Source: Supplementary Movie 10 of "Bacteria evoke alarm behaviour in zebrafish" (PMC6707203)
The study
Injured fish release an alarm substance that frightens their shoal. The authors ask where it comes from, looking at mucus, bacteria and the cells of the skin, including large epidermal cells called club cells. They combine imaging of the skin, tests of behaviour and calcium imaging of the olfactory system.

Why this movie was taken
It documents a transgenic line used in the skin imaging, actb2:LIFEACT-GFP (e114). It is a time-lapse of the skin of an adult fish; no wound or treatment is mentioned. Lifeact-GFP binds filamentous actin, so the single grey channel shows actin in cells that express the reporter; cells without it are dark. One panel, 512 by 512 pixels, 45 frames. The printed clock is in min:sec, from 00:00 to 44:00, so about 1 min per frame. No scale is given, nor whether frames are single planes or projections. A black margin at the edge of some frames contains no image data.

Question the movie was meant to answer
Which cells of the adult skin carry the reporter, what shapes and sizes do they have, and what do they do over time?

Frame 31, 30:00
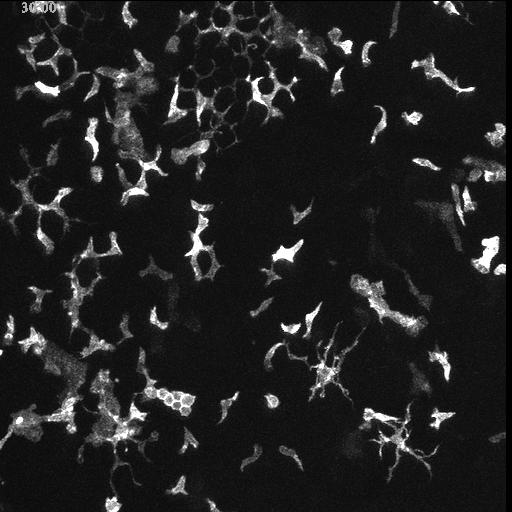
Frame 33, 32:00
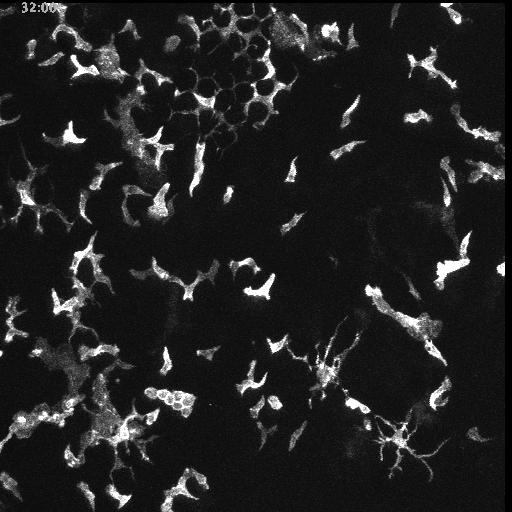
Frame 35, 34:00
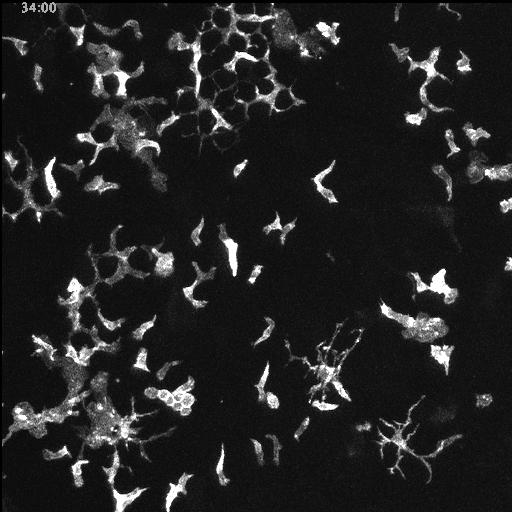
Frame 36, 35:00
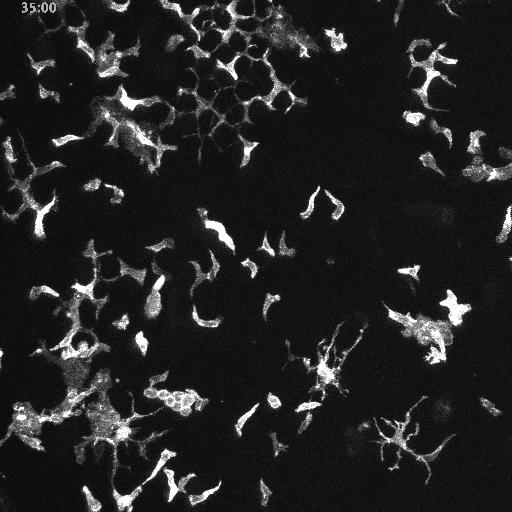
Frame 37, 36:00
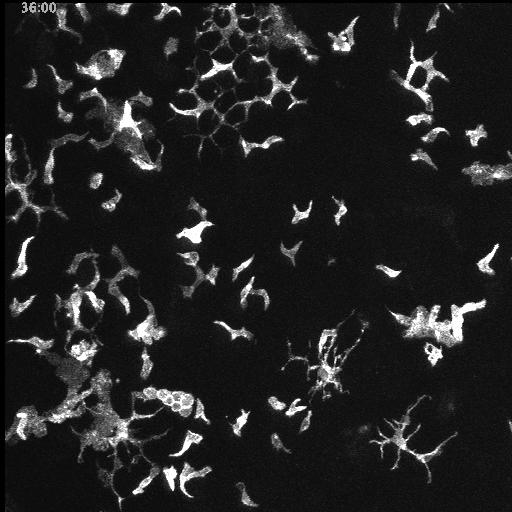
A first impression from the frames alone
One very bright cell may approach the large speckled cell and then stay as a companion for about ten minutes. The frames show a saturated, ruffled cell at 30:00-31:00 whose plausible minute-by-minute successors lie steadily closer to the speckled cell through 34:00. They then touch, overlap, leave and rejoin it from 35:00 to 43:00. The notes treat each contact as a separate visit by a passer-by. The unusual brightness allows another reading: a single cell approaching and repeatedly re-engaging one partner, while most contacts elsewhere last a minute or two. Leukocytes are known to swarm to, or be held by, macrophage-like cells. Attraction here is my inference, and identity between frames is probable but not certain. A shared crevice that traps both cells is the plain alternative.

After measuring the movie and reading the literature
Bright skin cell lingers beside a larger one
In one movie of adult zebrafish skin, a very bright crawling cell meets a larger speckled cell and stays touching or close to it for about seven minutes, but this was seen once, other cells gather at the same spot, and chance or a shared meeting place explains it as well as attraction does.

The first reader saw a very bright cell approach a large speckled cell and stay with it. One such encounter is real, and it is one of one. A saturated cell appears near the right edge at frame 30 and can be followed to about frame 43 in a stable field. Its edge gap to the speckled cell shrinks from 99 px to zero by frame 36. Over the next seven minutes the two are joined in six of eight samples, the other gaps being 8.5 and 3 px. Then several saturated bodies crowd the place and identity fails, so 'ten minutes' is too long.

Much speaks against attraction. A persistent walk stays as near in about one run in seven. The speckled cell itself moves about 50 px, so they converge. A similar bright cell, perhaps the same, came within 67 px at frame 20 and turned away, which would make it one lingering in two approaches. A second bright cell loops back on itself with no large speckled partner.

For a change of behaviour, the path during contact is tighter than all 16 overlapping comparator windows, which come from only two or three cells: 38 px corrected, against 60-98. The simulated probability is 0.0014 for that window and 0.0066 for the best window of the track. It weakens with other reference pools and longer search, to 0.09, or 0.21 with the uncorrected position. Choosing this cell is not allowed for. Correcting a merged position left two turns above 100 degrees, not three, and showed the cell nearly stopping at the end, so I withdraw 'turning without slowing'.

Other cells also gather. A nearby spot holds bright signal in all 16 frames from frame 30, but in only 11 once material joined to the speckled cell is excluded, and 5% of other sites are occupied as long. A small cell parks there for about six minutes. This slightly favours a shared place, with no structure seen.

Seen: convergence, adjacency, confinement. Untested: cause, cell types, true contact in depth. The authors say only that small cells resemble neutrophils and large ones macrophages. No other movie can test repetition. The paper neither describes nor plots such contacts in the text passages and figures I read. The nearest paper opened shows neutrophil-macrophage tethering in infected zebrafish. What remains new is a single unmarked pair in unwounded adult skin. Two markers, z-stacks every 10 s and many pairs would decide.

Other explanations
1. Chance meeting of persistent crawlers, about 35%. For: proximity not unusual (P 0.14-0.17); another bright cell makes a returning loop (net/path 0.12) with no large speckled partner; passed by at f20 without capture, if the same cell; confinement P rises to 0.09-0.21 under the broadest pools and search. Against: tighter than all 16 comparator windows.
2. Cell-specific attraction or adhesion, about 13%. For: straight approach, re-contact, 2 large turns and late slowing during contact. Against: mutual movement, other visitors, 1 event.
3. Artefact (identity swap, depth overlap, saturation), about 7%. For: 1 min sampling, clipping, another bright cell touching it at f40. Against: continuous core, drift small.

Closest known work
Nearest: PMC6746390 (opened by keyword): living neutrophils tether to macrophages and pass fungal spores in zebrafish. Same: contact between two moving phagocytes seen live. Different: infection, cargo transfer, two-colour identity, 3D. Left as new here: one unmarked pair in unwounded adult skin, without identity or transfer. PMC7237208 (opened by keyword): fast amoeboid metaphocytes and branched, near-stationary cells in zebrafish skin; same cell mixture, no pair contacts in passages read. PMC10110399 (opened by keyword): adult epidermis has Langerhans cells, metaphocytes, lymphocytes and neutrophils; cites metaphocyte-to-Langerhans antigen transfer. PMC7604347 (opened by keyword): no notable neutrophil-macrophage interactions on injured larval heart. PMC7289964 (opened by keyword): nothing useful in passages returned. PMC7372224, PMC6856356 (search abstracts only): neutrophil swarming and clustering at wounds. PMC4259815 (tried, not available).

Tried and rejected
Drift: rejected, at most 2.2 px. Offset as cause of late brightening: dark level stays 18-21; the cause of the rise is not known. Brightness as identity tag: rejected because of clipping and other saturated cells. 'Reversals without slowing': rejected after the f41 centroid was corrected. Shifted-site counts as proof of attraction: rejected, since several cells and the speckled cell contribute, and f13-29 and f30-35 are also raised (6% and 4% of sites as high). Uninterrupted independent occupation of the nearby spot: not supported, 11 of 16 frames. Not possible here: 10 s z-stacks, two markers, return rate over many pairs, replicate fish.

